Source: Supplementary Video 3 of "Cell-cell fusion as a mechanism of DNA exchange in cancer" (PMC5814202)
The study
The authors mix mouse cancer cells that make Cre recombinase with normal mouse cells carrying a Cre-activated reporter, and ask whether and how Cre activity passes from one to the other.

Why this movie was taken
To watch the co-culture live and trace where reporter-positive cells come from. B16.F10 melanoma cells expressing GFP and Cre (green) were added to adherent mouse embryonic fibroblasts (MEFs) labelled with CellTracker Blue dye (blue). The MEFs carry a loxP-STOP-loxP-tdTomato locus, so tdTomato (red) can be made only after Cre has acted on that locus. Live confocal imaging, single merged panel, one frame every 3–4 min, from about 2 to 18 h of co-culture. No clock is printed. Scale bar 50 µm.

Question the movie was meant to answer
Does any cell turn on tdTomato during the co-culture, and if so, which colours did it carry beforehand and how did it behave?

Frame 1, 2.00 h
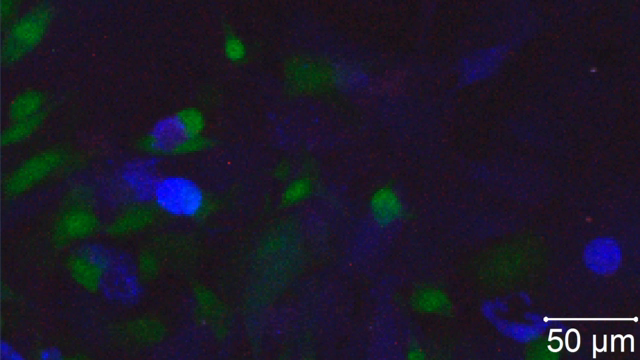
This co-culture is built so that tdTomato records a Cre event. The melanoma cells carry GFP and make Cre, a recombinase that works on DNA in the nucleus. The fibroblasts hold the target, a STOP cassette between loxP sites, and retain CellTracker in their cytoplasm. Neither cell type should make tdTomato alone: Cre, or genetic material encoding it, must reach a fibroblast genome, or the two genomes must come to share one cell. Fusion should give a cell with both GFP and CellTracker before tdTomato appears, whereas transfer by vesicles could switch on a fibroblast with little or no GFP. Excision, transcription, translation and chromophore maturation should delay the signal by hours.

At 2 h the melanoma cells have settled among the fibroblasts, many already spread or spindle-shaped and a few still compact. The fibroblasts range from faint, flat cells to intensely labelled round ones, which may be poorly attached, dividing or dying. Several pairs touch; in the close-up, GFP-positive cells cup a rounded CellTracker-positive cell, but the boundary between the labels stays sharp, so this is contact rather than evident fusion. One broad, dim cell in the lower centre shows both labels weakly, possibly through overlap in depth. No cell is clearly tdTomato-positive; the fibroblast's slight purple tint and isolated specks are too weak to count as reporter expression.

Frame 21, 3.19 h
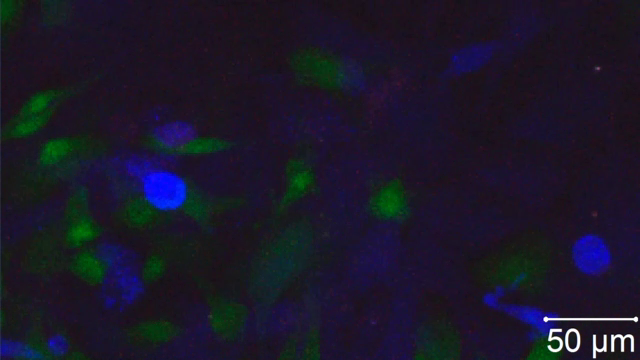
The melanoma cells are still attaching and beginning to migrate, and contact with fibroblasts has not yet produced a clear fusion. Near the brightest fibroblast, one melanoma cell draws its body in from an elongated shape, while the cell beneath the rounded fibroblast stretches into a spindle, as expected of crawling, actin-driven cells.

The melanoma cell capping that rounded fibroblast disappears between 2.59 and 2.77 h. The fibroblast gains no visible GFP, so mixing of their cytoplasms is unlikely; the melanoma cell probably detached or left the focal plane. The compact, isolated melanoma cell was lost similarly, by 2.42 h. The fibroblast then flattens, with small CellTracker-positive fragments beside it, perhaps shed blebs.

The broad, dim cell in the lower centre keeps both labels within one outline for over an hour. That makes chance overlap less likely and a hybrid worth following, although stable stacking or dye uptake remains possible. It shows no tdTomato, and neither does any other cell convincingly: the rounded fibroblast's purple tint was there at the start.

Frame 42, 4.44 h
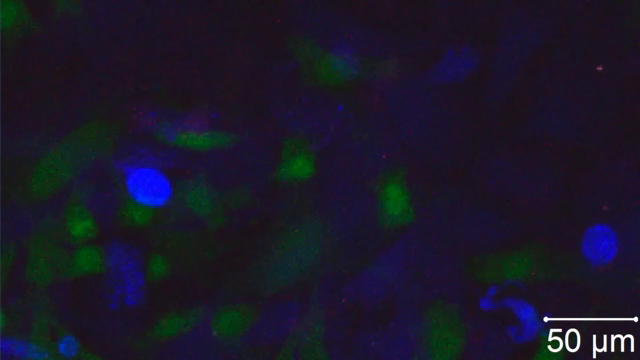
The melanoma cells are now spreading and remodelling, still without a clear Cre event. Beside the brightest fibroblast, a compact melanoma cell flattens between 3.43 and 3.78 h into a broad, dim sheet. Its GFP probably fades because the cell is thinner, not because it lost protein. The two spindle-shaped melanoma cells above it are gone by 3.43 h, having detached or moved away. Farther right, a spindle-shaped one shortens and broadens, as crawling cells do.

The purple-tinted fibroblast loses its compact shape and fades to a diffuse patch with small fragments, its tint not building up as accumulating tdTomato should. Flattening or degeneration could explain this.

The broad double-labelled cell keeps its outline and dims only slightly. By 4.0–4.4 h a very faint GFP-positive border and a thin curved extension become detectable beyond it, so its bright oval may be only the thick part of a wider, flat cell. It remains only a candidate hybrid. In the upper pair, GFP and CellTracker overlap more by 4.44 h, which may be one cell crawling over the other; only persistent mixing would suggest fusion. No cell convincingly expresses tdTomato, though a recent Cre event could still be silent.

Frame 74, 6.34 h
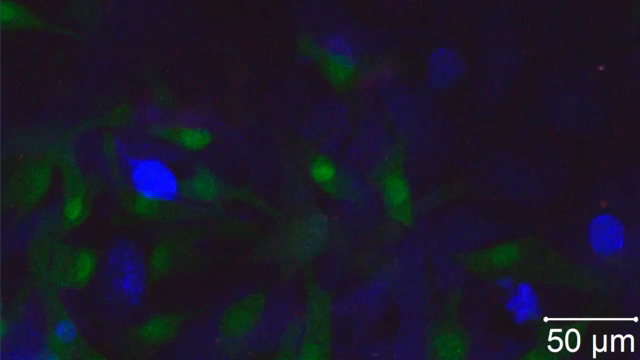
The candidate hybrid is now spreading as a thin, branched cell, while its bright oval draws in. The oval shrinks by about a fifth, to roughly 800 µm², and keeps both labels, but dim GFP increasingly fills a flat sheet around it, with an arm upward and a slender side process visible by about 5.5 h. Its contents are therefore moving into a wide, fibroblast-like outline; reshaping of one cell, or a melanoma cell's cytoplasm mixing into a flat fibroblast, would look alike here. From about 6 h a barely detectable tdTomato signal may be starting in the oval, too weak to call a Cre event alone.

Several melanoma cells stretch from blocky shapes into spindles with long, thin processes. The central one moves about 15 µm, compacting by 5.69 h and then trailing a faint extension. GFP looks stronger over their oval centres, probably where the cell is thickest over the nucleus.

The hooked fibroblast at lower right curls into a C by 6.04 h, then gathers into a lobed mass by 6.34 h. This could be retraction or death, and it gains no visible GFP. The brightest fibroblast instead tapers at its ends, suggesting attachment. In the upper pair, the two labels are largely separate again, which weakens the case for fusion there. A small round CellTracker-positive body at lower left stays mixed with GFP, perhaps from an overlapping or engulfing melanoma cell. The faint purple patches do not build up as tdTomato should.

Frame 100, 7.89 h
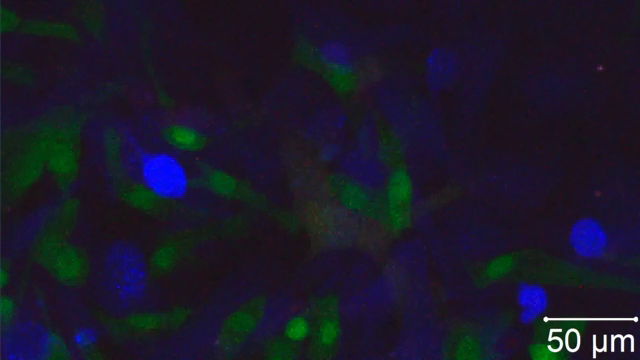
The candidate hybrid is switching on tdTomato, the first convincing sign of a Cre event. The broad cell that has carried both GFP and CellTracker since 2 h had only a trace of tdTomato signal around 6 h; it is unmistakable by about 7.1 h and strengthens through 7.89 h, filling an angular body, an upward arm, the side process and, faintly, a lower arm. GFP already occupied the body, upper arm and side process before tdTomato did, so the reporter is filling the same cell. Unlike the earlier purple patches, this signal builds up and follows one cell's outline, as a soluble reporter should. Double labelling before tdTomato favours fusion, possibly before filming began, with the delay covering excision, expression and maturation. The fusion itself was not seen, and uptake of GFP and Cre without fusion remains possible.

A faint reddish patch beside the upper pair has been there since 2 h and does not build up, so it is probably autofluorescence rather than a second positive. The small lower-left body loses its mixed GFP, favouring overlap there.

Below the centre, a melanoma cell rounds by 7.12 h, pinches in two at 7.3 h and leaves two daughters: ordinary division, without tdTomato.

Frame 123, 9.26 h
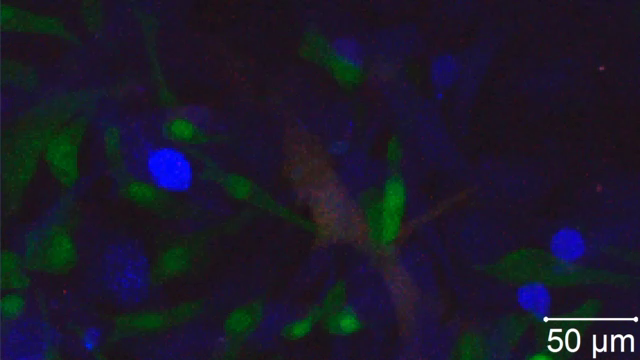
The reporter-positive cell is still accumulating tdTomato, so the recent switch-on looks like sustained expression from a recombined locus. tdTomato roughly doubles in the cell's thick centre while GFP there hardly changes, so new reporter is outweighing the GFP the cell already carried rather than replacing it. The cell also remodels: its wide body narrows, and its side process becomes thinner and sharper. The lower arm, faintly positive at 7.89 h, more than doubles its tdTomato signal. tdTomato reaches all these parts, which supports one living, adherent cell with connected cytoplasm. By about 9.2 h a very faint trace of reporter also shows beyond the upper end of the body, perhaps a thin process.

A compact melanoma cell beside it rounds, then shifts against the neighbouring spindle-shaped melanoma cell, without visibly entering the tdTomato-positive cell. The faint reddish patch near the upper pair does not build up, so there is still no second positive.

At right, a round fibroblast drifts about 12 µm onto a broadening melanoma cell, while the fibroblast below draws in its lobe. Neither gains tdTomato; contact is evidently not enough, at least so far.

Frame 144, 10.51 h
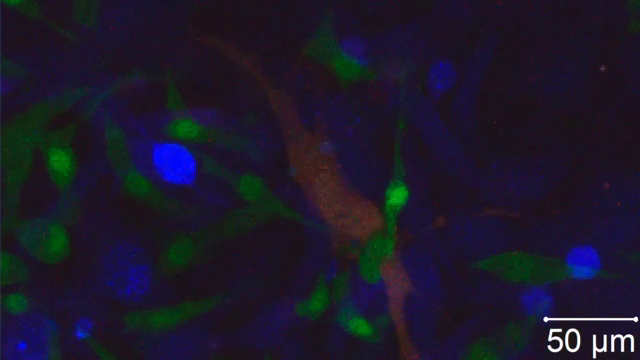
The reporter-positive cell keeps accumulating tdTomato and is now polarising along one long axis. The barely visible extension beyond its upper end becomes, by 10.51 h, a continuous, tapered arm filled with tdTomato. Some of this is probably an existing thin process becoming visible as reporter enters it, but the arm also thickens, so cytoplasm is probably moving in. From about 9.9 h a second, much thinner process rises from the body toward the upper melanoma cell. The lower arm narrows, while the side process thins to a beaded strand with one swelling, as a retracting or tension-starved process does. This active reshaping suggests a viable cell with a working cytoskeleton, not a dying one.

Two neighbouring melanoma cells part: one gathers its body into a compact knot on a long, thin process, while the other slides across the positive cell's waist. Its GFP stays sharply bounded, so this looks like crawling over rather than another fusion.

At right, the round fibroblast's lower edge now mixes with GFP, probably by overlap, and the one below dims. Neither makes tdTomato.

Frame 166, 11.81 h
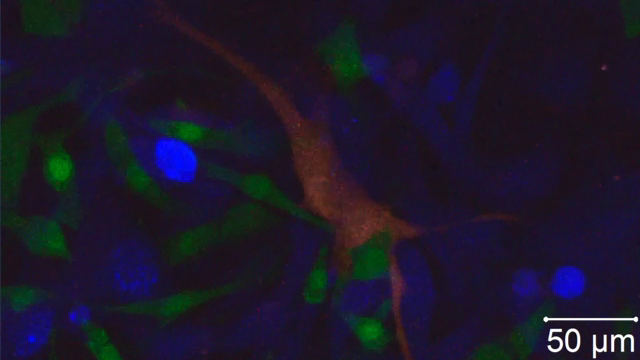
The reporter-positive cell is still elongating along its tdTomato-filled upper arm. The farthest detectable tip advances about 20 µm in 1.3 h, and the arm brightens and thickens behind it, consistent with cytoplasm following a protrusion. The thin second process persists and slowly gains reporter as it points toward the upper melanoma cell. The swelling on the side process fades in place while the process's base widens into a cone from about 10.7 h, so its contents may be draining back or the body advancing into it. Its expression and remodelling support a viable cell.

At right, the melanoma cell touching the round fibroblast dims and breaks up at 10.92 h and is gone by 11.16 h, through detachment or rupture. The fibroblast immediately loses its mixed edge, so that was overlap. The knotted melanoma cell vanishes with its long process between 11.16 and 11.40 h, probably by detaching. Its former neighbour stays against the positive cell's waist, its GFP sharply bounded.

No other cell convincingly gains tdTomato: repeated contact remains insufficient, though recent transfer could still be silent.

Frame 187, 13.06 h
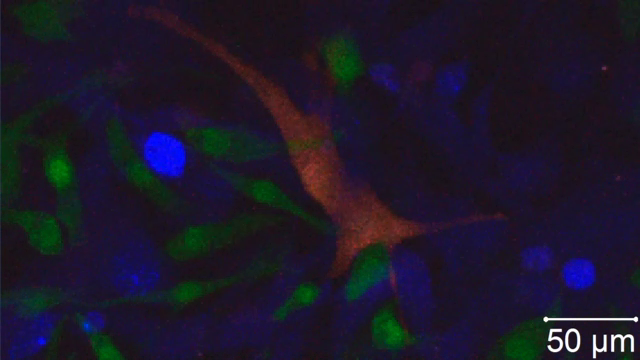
The tdTomato-positive cell is still gaining reporter and redistributing its body among its processes. Its upper arm thickens and swings outward, the tip moving only about 10–15 µm, so extension has slowed. The lower arm thins from about 12.2 h to a barely visible thread, as in retraction, although a melanoma cell moving onto it hides part of its course. Meanwhile the side process widens along its length and its tip barely moves, suggesting that cytoplasm is refilling it. This weakens the earlier idea that it was retracting.

The melanoma cell beside the brightest fibroblast shifts its body roughly 15 µm toward the positive cell. From 12.23 h a narrow GFP band crosses that cell's upper body, probably this melanoma cell's leading process passing over or under it. The band stays confined, arguing against cytoplasmic mixing. A smaller melanoma cell rounds until about 12.5 h, then re-extends as a spindle without dividing.

The thin process toward the upper melanoma cell is also filling: a tdTomato-positive patch brightens against that cell's flank, joined to the positive body by a faint strand, so it is best read as part of the same cell rather than a second positive.

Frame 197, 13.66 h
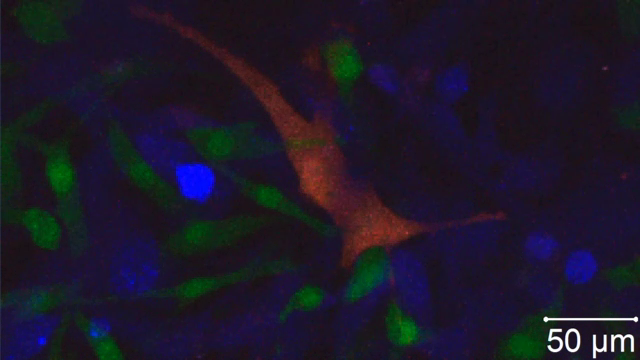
The reporter-positive cell is now mainly consolidating: its long upper arm and side process hold their length, while the short foot at its lower end withdraws about 5 µm, as when rear adhesions release. A notch deepens beside the upper arm, leaving a short shoulder from which the faint strand runs to the patch beside the upper melanoma cell. Weak reporter also shows just beyond that melanoma cell by 13.66 h, so this thin process is probably reaching past it.

The brightest fibroblast stays put until about 13.3 h, drifts slowly, then jumps about 15 µm in the last 7 min, ending smaller and more angular. That burst is fast for fibroblast crawling; a loosely attached cell probably lost a tether and recoiled or rolled. Weak CellTracker at its former site may be a flat fibroblast it had covered. It settles among melanoma cells without gaining visible GFP or tdTomato.

The GFP band across the positive cell remains confined after more than an hour, further favouring overlap over fusion.

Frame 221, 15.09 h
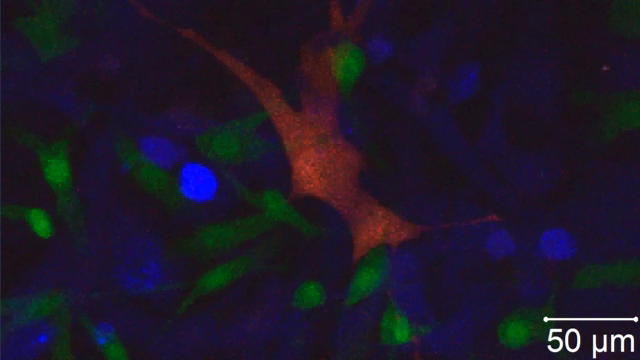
The tdTomato-positive cell is opening a second front and shifting its body into it. The thin process running from its shoulder past the upper melanoma cell thickens into a broad arm. Its tip, already just beyond that melanoma cell, forks into prongs that lengthen from about 14 h; by 14.85 h reporter clearly runs from body to fork, so patch, strand and prongs belong to one cell. The older upper arm thins toward its end while the main body bulges, so cytoplasm is probably being drawn back and redirected as protrusions compete.

The GFP band crossing the cell withdraws by about 14.6 h as its melanoma neighbour shortens, leaving at most a faint spot and no spread of GFP, which supports overlap rather than mixing.

Two round fibroblasts near the side process drift about 20 µm toward it without gaining tdTomato. Beside the brightest fibroblast, the dimmer cell gathers into an oval, supporting its identity as a separate, uncovered fibroblast.

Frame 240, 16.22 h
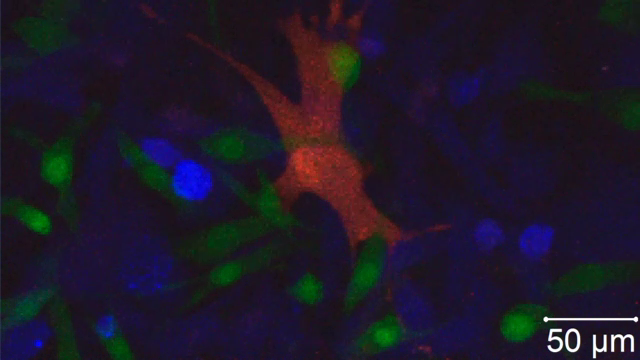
The tdTomato-positive cell is committing to its newer front. The broad arm widens, fills with reporter and spreads into a fan with several fingers by 15.86 h, probably actin-driven protrusion fed by cytoplasm from elsewhere. Its older upper arm thins until a stretch near the end is no longer visible, leaving a faint distal remnant, as a drawn-out retraction fibre or shed fragment would. The side process holds until about 15.5 h, then shortens, losing roughly 25–30 µm overall, so it is now retracting. A short new lobe also pushes toward the neighbouring spindle-shaped melanoma cell, so the cell has not fully polarised.

The fan's arm increasingly overlaps the upper melanoma cell, but that cell's GFP outline stays sharp. The melanoma cell near the brightest fibroblast narrows into a spindle, and its GFP band reappears across the positive cell from about 15.5 h. Again it stays confined, supporting repeated crawling over or under rather than another fusion. No other cell convincingly gains tdTomato.

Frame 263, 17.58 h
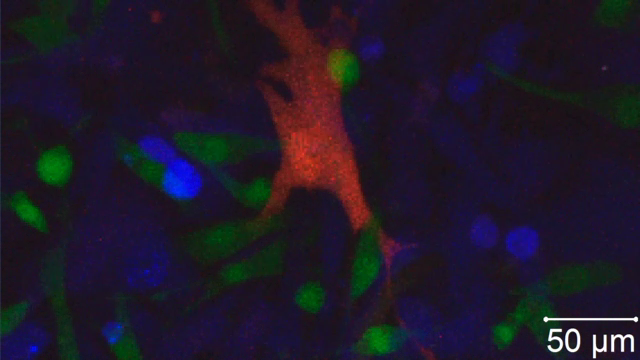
The tdTomato-positive cell is resolving its competition between protrusions in favour of the newer front. Its older upper arm, still long at 17.23 h, loses about 20 µm in a single 3.6-min step and about 40 µm overall by 17.58 h; a stub folds against the main arm and the distal remnant gathers into a small spot. That speed suggests adhesion failure followed by tension-driven recoil. The fan sends a finger farther outward, while the lower lobe becomes a tapered process about 10–15 µm longer. The foot narrows at its neck and the side process shortens, probably feeding cytoplasm to the body.

The GFP band breaks into spots by 17.11 h and is gone by 17.35–17.41 h as its melanoma neighbour shifts away, again fitting overlap. At lower right, a round melanoma cell divides by 16.87 h; one daughter re-spreads while the other stays rounder, both without tdTomato.

By 17.6 h, one double-labelled cell remains the only convincing Cre event: it kept remodelling for over ten hours after switch-on but did not divide. Its origin supports fusion without proving it.

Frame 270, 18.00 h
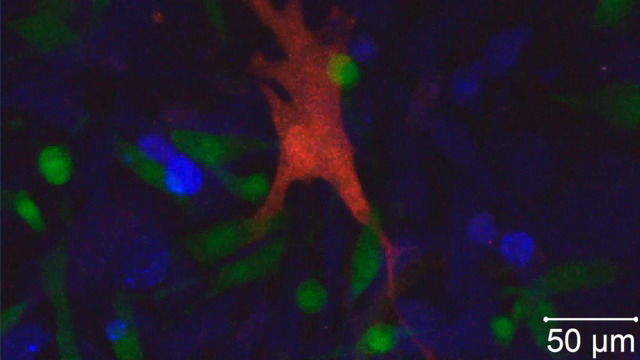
The tdTomato-positive cell holds its new polarity and makes only fine adjustments, with the fan anchored while the opposite end is drawn in. The concave edge between its two lower processes moves up about 5 µm, and the foot beyond the neck slims from a triangle to a narrow, still tdTomato-filled thread. Both fit contractile tension pulling on fixed adhesions. The folded stub from the old upper arm pushes out again by a few micrometres with a blunter tip, so that membrane is still active after the recoil. tdTomato remains strongest over the oval centre, probably the thick region around the nucleus; whether it holds one nucleus or two, a key test of fusion, cannot be resolved.

At far right, a melanoma cell reels in a long process, steadily losing roughly 35 µm after 17.7 h without leaving visible GFP on the fibroblasts nearby. The round melanoma cell on the fan's arm keeps its sharp GFP outline. No second cell convincingly makes tdTomato.

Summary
TdTomato is a delayed, lasting record that Cre has reached a fibroblast's loxP locus. After recombination, reporter still has to be made and mature, so the signal lags the Cre event. From 2 h, melanoma cells attached, spread and crawled over and under fibroblasts, and GFP overlaps usually resolved without mixing. One broad, dim cell carried GFP and CellTracker within one outline from 2 h. Between about 4 and 6.3 h its bright oval drew in while dim GFP filled a wide, thin sheet with arms. A trace of tdTomato was detectable around 6 h, unmistakable by about 7.1 h, then kept accumulating, consistent with sustained expression.

This cell also remodelled throughout. Its long upper arm, faint by about 9.2 h, extended until about 13 h. A second, thin process toward the upper melanoma cell appeared at about 9.9 h, thickened into a broad arm by 15.09 h and became a fan by about 16 h. The old arm then recoiled about 20 µm in under 4 min after 17.23 h, leaving the fan dominant at 18 h. Melanoma cells divided at about 7.3 and 16.87 h; the tdTomato-positive cell did not. Most fibroblasts touching melanoma cells stayed negative.

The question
Yes: one cell convincingly turned on tdTomato. It carried both GFP and CellTracker beforehand (2.00 and 6.34 h), became clearly positive by 7.1–7.89 h, and stayed attached, motile and undivided to 18 h (11.81, 15.09 and 18.00 h). The movie answers the question clearly for switch-on and behaviour, but only partly for origin. tdTomato shows that the cell contains the fibroblast locus, and earlier GFP suggests melanoma contents, so fusion is the favoured reading. In two companion movies of the same co-culture, a broad, dim GFP-positive cell likewise came before tdTomato. However, the fusion preceded filming or was missed, nuclei are not resolved, and the early double label is dim. Stacked cells, or a fibroblast that took up GFP and Cre, remain possible: vesicles carrying Cre mRNA can switch on a reporter without fusion in neurons (PMC4043485). One cell cannot establish frequency.

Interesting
First, the positive cell's GFP becomes hard to see as tdTomato rises, but this looks mostly like masking. In its thick centre the GFP signal stays nearly level from 7.9 to 18 h while tdTomato rises about tenfold, unless tdTomato bleeds strongly into the GFP channel. Persisting GFP in a growing cell would fit continued synthesis from a melanoma gene, as in a hybrid, although stable transferred protein could also last. CellTracker, which cannot be remade, no longer stands out by about 10.5 h. My confidence is moderate to low; unmerged channels, then single-cell DNA or karyotype analysis, would test this.

Second, the cell maintains competing protrusions and then abruptly drops one. Its large, branched form resembles a fibroblast more than the neighbouring spindle-shaped melanoma cells, perhaps reflecting fibroblast cytoskeletal control. The remodelling is certain, its cause a guess. Comparing unfused Cre-activated fibroblasts with verified hybrids, using actin and adhesion markers, would help.

Third, the cell did not divide in about eleven hours after switch-on, while two melanoma divisions occurred nearby. It might be arrested or simply slow; confidence is low with one cell. In the companion 18–40 h movie a broad double-labelled cell shows two nucleus-like discs, one richer in GFP and one in CellTracker, before it turns positive; it later rounds up and is lost, by apoptosis according to its caption. Two unmerged nuclei could therefore be one reason for not dividing. Longer tracking with nuclear and cell-cycle reporters would tell.

